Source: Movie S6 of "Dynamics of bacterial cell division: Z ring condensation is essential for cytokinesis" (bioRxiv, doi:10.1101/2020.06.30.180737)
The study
The authors image division proteins in living Bacillus subtilis. FtsZ, a tubulin homolog, forms filaments that were already known to treadmill (subunits add at one end and leave at the other). The authors ask what three FtsZ binding proteins (ZBPs: EzrA, SepF and ZapA) do, by removing or overexpressing them.

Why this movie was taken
It compares FtsZ in two strains, side by side. Left, labelled Control: strain bAB219, with the ZBPs present. Right, labelled ΔZBPs: strain bGS308, with sepF and zapA knocked out and ezrA, under a xylose-inducible promoter, depleted for 7 hours before imaging. Both express FtsZ-mNeonGreen, shown in greyscale; bright signal reports FtsZ. Imaging is by TIRF microscopy, which shows fluorescence close to the coverslip. Frames are 1 s apart for 100 s, played at 30 frames per second (30x actual speed). Scale bar 5 µm. No clock is printed.

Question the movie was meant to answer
How does FtsZ behave over time in cells lacking the ZBPs, compared with control cells?

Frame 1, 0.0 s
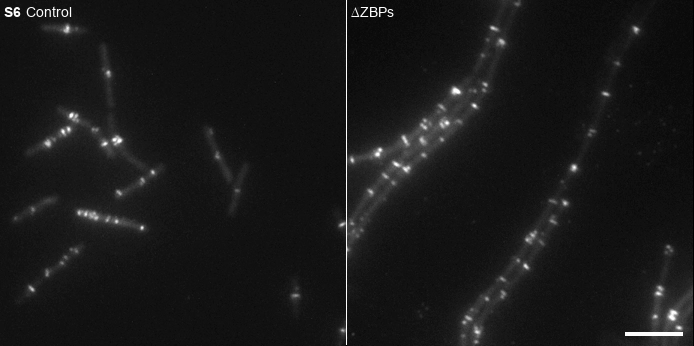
FtsZ builds the scaffold for division in these rod-shaped bacteria. It binds GTP, polymerises into short filaments and is held to the inner membrane by anchors such as FtsA. Hydrolysis lets subunits leave one end while others join the opposite end, so filaments treadmill around the circumference. From other work, filaments normally condense into a midcell Z ring that guides septal wall synthesis. EzrA, SepF and ZapA bind FtsZ directly, and SepF and EzrA also contact the membrane. The experiment asks which of these behaviours survive without them.

Control cells are short rods a few micrometres long. Some carry one compact FtsZ band near midcell, probably a Z ring whose coverslip-facing arc is all TIRF captures; others hold several foci along their length, perhaps filaments not yet condensed.

The ΔZBP cells extend beyond the field as filaments tens of micrometres long, so growth has probably continued through the depletion while division failed. FtsZ still assembles there: foci and short bars, many lying across the cell axis, sit singly or in loose clusters at many sites, over a dim haze that is probably unassembled FtsZ. Polymerisation and roughly circumferential alignment therefore persist, but a still frame cannot show whether these filaments treadmill.

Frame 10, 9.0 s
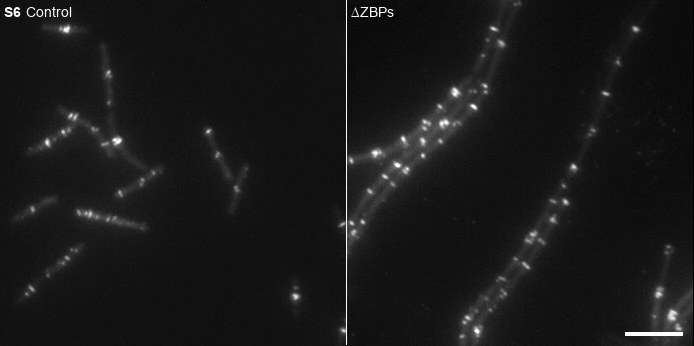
FtsZ filaments in the control cells are turning over within seconds, while the cells themselves stay put. One rod crowded with foci loses the bright focus at its pole between 4 and 6 s, and another rod gains one at its pole by 8 s; elsewhere, a compact focus becomes a short bar across its cell. Such changes would fit treadmilling: B. subtilis filaments are known to move around the circumference at roughly 30 nm/s, or about 0.3 µm in this interval. Filaments could also be carried out of the thin TIRF layer, or could shrink and nucleate, so each loss need not be disassembly. Midcell bands persist, probably because many filaments overlap there.

In the ΔZBP filaments, FtsZ is not frozen either. Several foci change brightness or shape, and one faint spot strengthens, but most sites keep their position along the cell. Dynamics therefore seem to survive without ZBPs, though directional treadmilling is not yet shown, and no foci have visibly gathered into a ring.

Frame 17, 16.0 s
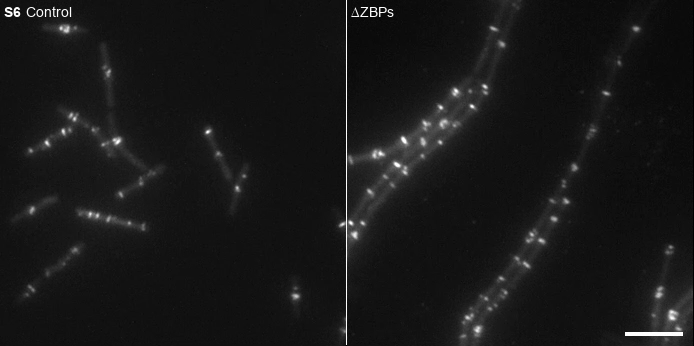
FtsZ keeps reorganising in both strains. In the control, assemblies come and go at particular sites. One rod loses most of the focus brightness in one half of its length by about 12 s, while a nearby rod strengthens a focus at its pole. The crowded rod redistributes its foci and ends with a brighter one near its far end. Because neighbouring rods gain signal as others lose it, bleaching alone cannot explain this; filament turnover or movement out of the TIRF layer could.

Without ZBPs, FtsZ clusters remodel internally but stay at their sites. Two compact clusters loosen into several resolvable spots, a bright focus becomes a close pair, and an isolated bar shortens and dims. These foci are probably groups of short filaments moving or turning over within a shared zone, which would fit treadmilling. At 30 nm/s, however, 7 s gives only about 0.2 µm, near the resolution limit, so direction remains unproven. The loosening also hints at weak cohesion without ZBPs, though control bands too change shape.

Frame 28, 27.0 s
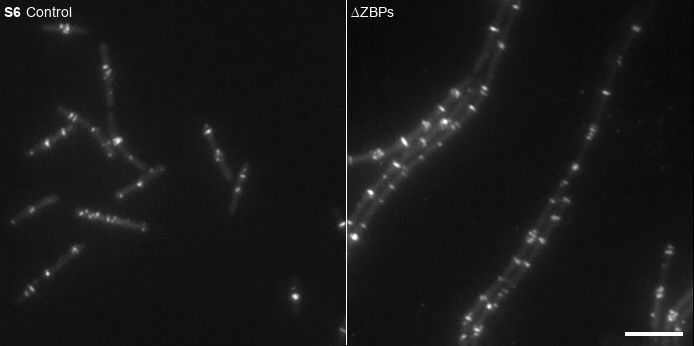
FtsZ moves directionally across a ΔZBP cell in this interval, as treadmilling filaments should. One bar in the upper bundle shifts steadily from one flank of its cell toward the other at about 15 nm/s, covering nearly 0.2 µm by 27 s. That is below the 27 to 28 nm/s median of mature *B. subtilis* rings and nearer the 19 nm/s of nascent ones (PMC8079713), but viewing a curved membrane from below also lowers the apparent speed. So directional motion survives without ZBPs, at this site at least; single subunits are not resolved.

Clusters meanwhile both tighten and disperse. One loose cluster in the bundle gathers into a single bright spot by 27 s and another near the filament's end becomes compact, while a third, bright at 16 s, fades into weak spots; in the long filament a faint focus grows strong from about 20 s. The loosening I noted earlier is therefore weak evidence for poor cohesion, since clusters can still compact, at least briefly. Filaments probably overlap for a time as they pass through a shared zone, then separate or shrink.

Control FtsZ behaves similarly. One rod builds a focus near its middle, another regains a polar one, the crowded rod loses its strongest foci, and one midcell focus creeps across its rod at 6 to 8 nm/s.

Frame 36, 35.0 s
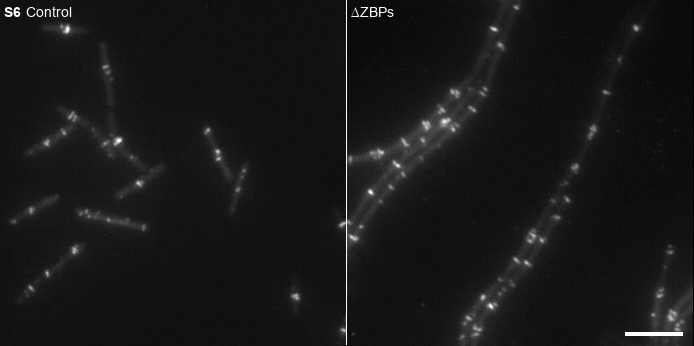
The ΔZBP cells slide lengthwise past each other and carry their FtsZ sites with them. Where two strands of the long filament lie side by side, one strand's sites have all moved the same way along the axis since the start, by about 0.2 to 0.4 µm at 35 s, while the adjoining strand's have hardly moved. The bundle's outer strand behaves alike, at up to 0.5 µm. Whole rows of sites moving in step cannot be treadmilling; continued elongation beyond the field, pushing one cell along its neighbour, is the likely cause. Control sites barely shift along their cells.

Within those sites, clusters do not stay condensed. The bundle site that had tightened into a single bright spot spreads into several weaker ones by 35 s, the compact spot near a filament's end flattens into a bar across the cell, and a strong bar farther along fades. In the long filament, however, spots draw together into a brighter one, so filaments still meet without ZBPs. Probably these are chance overlaps of moving filaments with too little lateral attraction to hold them. That is a guess, because some control clusters also disperse.

In the control, the uppermost rod's cluster merges into one focus, another rod strengthens its midcell signal as a close pair, and the crowded rod loses much of its focus brightness.

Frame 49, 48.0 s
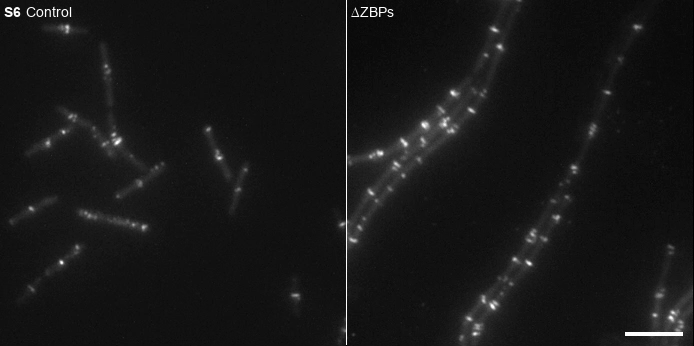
FtsZ can start a new assembly far from an existing one, as the control rod nearest the lower corner shows. A focus appears between its polar cluster and its central focus at about 37 to 39 s and brightens through 48 s, while the old central focus fades. The two sites lie roughly 1.5 µm apart and coexist, and treadmilling at 30 nm/s would cover only 0.4 µm, so one focus did not travel to the other. Local nucleation, or filaments rotating into the TIRF layer, is more likely. Rotation gains some support because the new focus shifts about 0.1 µm across the rod between 41 and 48 s while hardly moving along it. Another rod's bright focus loosens and dims as small foci form near its pole. Elsewhere a midcell pair merges, and the isolated rod's signal sharpens into a bar across the cell.

Without ZBPs, the bundle's brightest cluster breaks into several spots by about 44 s, while two neighbouring clusters compact and a new weak focus appears farther along. Assembly, clustering and dispersal thus continue at sites that keep their order along each cell, even as the sliding strands carry their whole rows of sites onward, and no lasting ring has visibly emerged.

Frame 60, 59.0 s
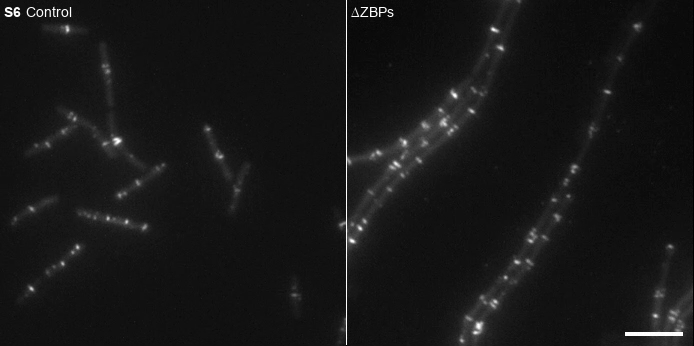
FtsZ now moves directionally in the control too. The focus that arose in the lowest rod continues straight across its cell, about 0.25 µm between 41 and 59 s, at 12 to 14 nm/s and with almost no shift along it. That is close to the speed of the ΔZBP bar between 16 and 27 s, so these two examples give no sign that ZBPs set treadmilling speed.

FtsZ filaments without ZBPs can lie side by side without fusing. In the upper bundle, a loose cluster brightens by about 50 to 52 s into two parallel bars across the cell, roughly 0.4 µm apart, which stay resolvable through 59 s. A control rod, though, has held two similar bars about as far apart near its pole since the start. Side-by-side bars therefore do not in themselves show weak attraction between filaments in the ΔZBP cells. Tight merging occurs there as well, as spots near the end of the long filament draw into a brighter mass by 55 s. One bar in the bundle fades early, and a bright one in the long filament dims and splits after 55 s.

Elsewhere in the control, the lowest rod's distal focus strengthens from about 54 s as the moving one starts to weaken, another rod gains a polar focus by 52 s, and the isolated rod's bar dims.

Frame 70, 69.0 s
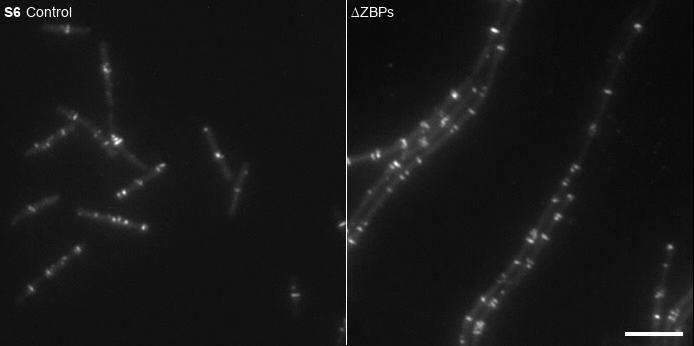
FtsZ bars lying side by side change independently of one another. In the bundle, the two parallel bars from the last note remain resolvable to 69 s, but one becomes dominant from about 62 s as its partner weakens. In the branch that splays from the bundle, a blurred cluster sharpens by 64 s into two separate bars across the cell. Spots midway along the long filament draw closer from about 66 s, so close approach is still possible without ZBPs, while the brighter mass near that filament's end loosens and dims, so that merger did not last. In the ΔZBP cells at the field's lower corner, another bar has drifted steadily across its cell since about 30 s, roughly 0.35 µm, a further sign of slow directional motion.

Control FtsZ condenses at some sites: close pairs in two rods give way to single bright foci by about 66 to 69 s, perhaps through ZBP-assisted bundling or because one member faded, and the isolated rod's bar sharpens again. Yet the brightest control focus breaks into several spots, and another rod loses its polar focus while a neighbour strengthens one. Condensation is therefore not uniform even with ZBPs.

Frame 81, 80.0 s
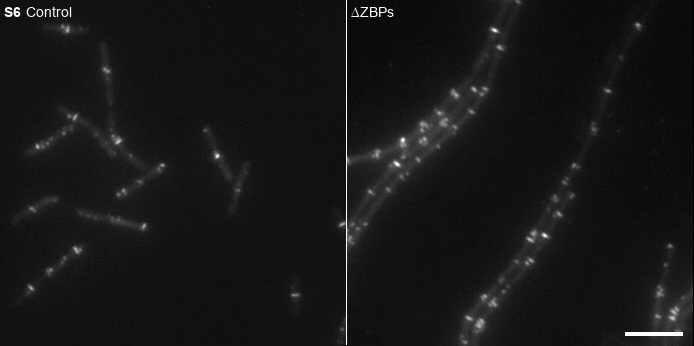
FtsZ clears quickly from one part of a control rod while persisting a micrometre or two away. In the crowded rod, the separate interior foci weaken from about 71 s and leave faint spots in a haze by 78 to 80 s, yet its polar focus remains as a short bar across the cell. Filaments there have probably shrunk, releasing subunits, or moved out of the TIRF layer. From other work, FtsZ in *B. subtilis* rings exchanges with a half-time of several seconds, so loss this fast is plausible. A neighbouring rod's bright focus near one pole also dims by 73 s, and another rod loses polar signal late while its central focus stays bright.

Without ZBPs, the bundle's bright cluster loosens into a pair by about 74 s as two foci farther along it strengthen. The dominant member of the earlier parallel bars persists, and a bar midway along the long filament brightens. Assembly and loss therefore still proceed locally, with no visible sustained ring condensation.

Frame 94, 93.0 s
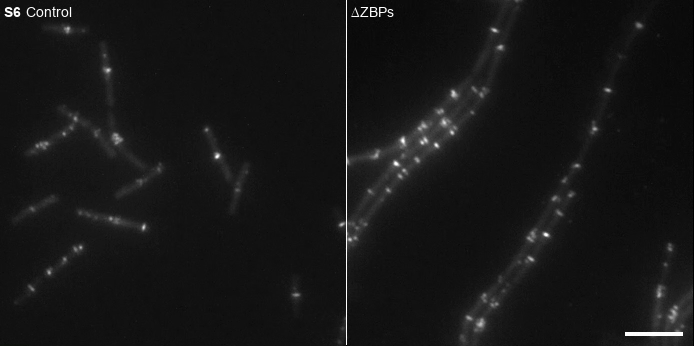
FtsZ loss from part of a control cell is reversible within some 10 to 15 s, so the cell probably keeps an assembly-competent subunit pool. The crowded rod, whose interior foci had faded to haze by 80 s, shows distinct interior spots again by 93 s while its polar focus persists. The rod that had lost its polar signal regains it by about 91 s beside a steady central focus. Meanwhile a neighbour dims at both ends from about 84 s. Nucleation or movement back into the TIRF layer could explain the returns.

Without ZBPs, FtsZ also builds up locally: a weak bundle focus strengthens from about 84 s and is bright by 91 s, as another nearby does late. A blurred cluster resolves into two side-by-side bars by about 89 s. In the long filament, a close pair ends as one dominant bar, but its members do not join: one brightens as the other fades in place from about 89 s. Neighbouring assemblies thus gain and lose subunits separately, as unbundled filaments would, though fading of one member could also give control pairs their single foci. Dynamic assembly survives ZBP loss, and no sustained ring condensation has appeared over 93 s.

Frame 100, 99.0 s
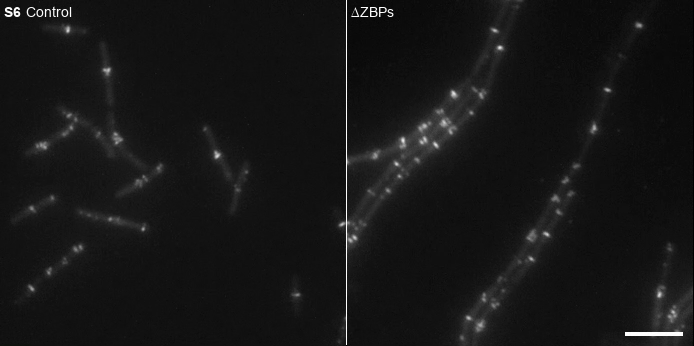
FtsZ keeps assembling and dispersing at local sites without ZBPs up to the end of the movie. In the bundle, a focus bright at 93 s fades from about 95 s to a weak spot by 99 s, while its neighbours keep most of their signal, so local filament loss or movement out of the TIRF layer is more likely than bleaching alone. A compact bundle focus also extends into two adjoining spots. In the long filament, one focus brightens and a nearby loose cluster draws into a denser mass, as the bright bar beside it dims. One strand of that filament has now carried its sites 0.8 to 0.9 µm along the strand beside it since the start, so these undivided cells probably keep growing.

Control FtsZ shifts as quickly: one rod's strong polar focus dims, another rod gains a polar focus, and a third resolves several spots near its middle.

Over 99 s, then, ZBPs are not needed for FtsZ turnover, for roughly circumferential alignment or for slow directional movement across the cell, as treadmilling predicts. The ΔZBP cells show no site that grows into a dominant ring. That fits ZBPs promoting filament bundling, but several control cells also keep loose foci, so this field alone does not prove a condensation defect.

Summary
FtsZ polymerises on the inner membrane, and its filaments treadmill (known from other work). In other work, ZBPs help filaments condense into the midcell ring that guides septum synthesis. Control cells here are short rods holding midcell bands or several foci. ΔZBP cells are filaments tens of micrometres long, probably because growth outran division, yet they assemble FtsZ at many sites, often as bars across the cell.

FtsZ stayed dynamic in both strains. In the control, a new focus arose about 1.5 µm from an existing one (37 to 48 s) and moved across its rod at 12 to 14 nm/s until about 60 s; a crowded rod lost interior foci by 80 s, then regained spots by 93 s. Without ZBPs, one bar crossed its cell at about 15 nm/s (12 to 34 s), a cluster tightened by 27 s and spread by 35 s, and a bright focus faded between 95 and 99 s. Sites kept their order along each cell, but some ΔZBP strands slid lengthwise past their neighbours, carrying all their sites along.

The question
Without ZBPs, FtsZ still assembles, aligns roughly across the cell, turns over within seconds and, at resolvable sites, moves steadily across the cell at speeds like the control's. This fits treadmilling that does not depend on ZBPs. It does so at many sites, where clusters tighten and loosen without visibly maturing into a dominant ring.

The movie answers the dynamics well, with limits. Frames at 0, 27, 48, 80 and 99 s show the persistent activity and scattered assemblies. Clean crossings are few, most sites are crowded, and the speeds (roughly 6 to 17 nm/s) are minimum values because the membrane curves away; mature rings elsewhere give 27 to 28 nm/s (PMC8079713). The condensation defect is less clear-cut: some ΔZBP bars persist throughout, a control rod holds two unfused bars 0.4 µm apart for nearly 60 s, and in other movies of this study the same control strain forms long chains or filaments with parallel bars. Filament bundling by ZBPs fits but is not demonstrated.

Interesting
1. FtsZ sites in ΔZBP filaments outlast their changing contents, and along the single upper stretch of the long filament they sit about 3 to 3.7 µm apart. Nucleoid occlusion or the Min system might restrict assembly to permitted zones. Persistence is fairly certain, the cause a guess. Imaging DNA with FtsZ, then deleting *noc* or *minCD*, would test it.

2. ΔZBP cells slide past each other. One strand in each side-by-side group carries its sites 0.6 to 0.9 µm along in 99 s, while parts of the adjoining strand hardly move; sites near opposite ends of the long filament also separate by about 0.4 µm over 29 µm. Sliding is fairly certain, elongation as its cause likely, and whether one cell spans the 29 µm unknown. Membrane dye and longer imaging would test it.

3. Control foci fade and return near poles and inside the crowded rod. They might compete for a shared subunit pool, and in the lowest rod the new focus does brighten as its neighbours dim. Elsewhere foci in one cell rise together at least as often, so general competition is doubtful. Varying FtsZ levels and comparing TIRF with whole-cell imaging would test it.

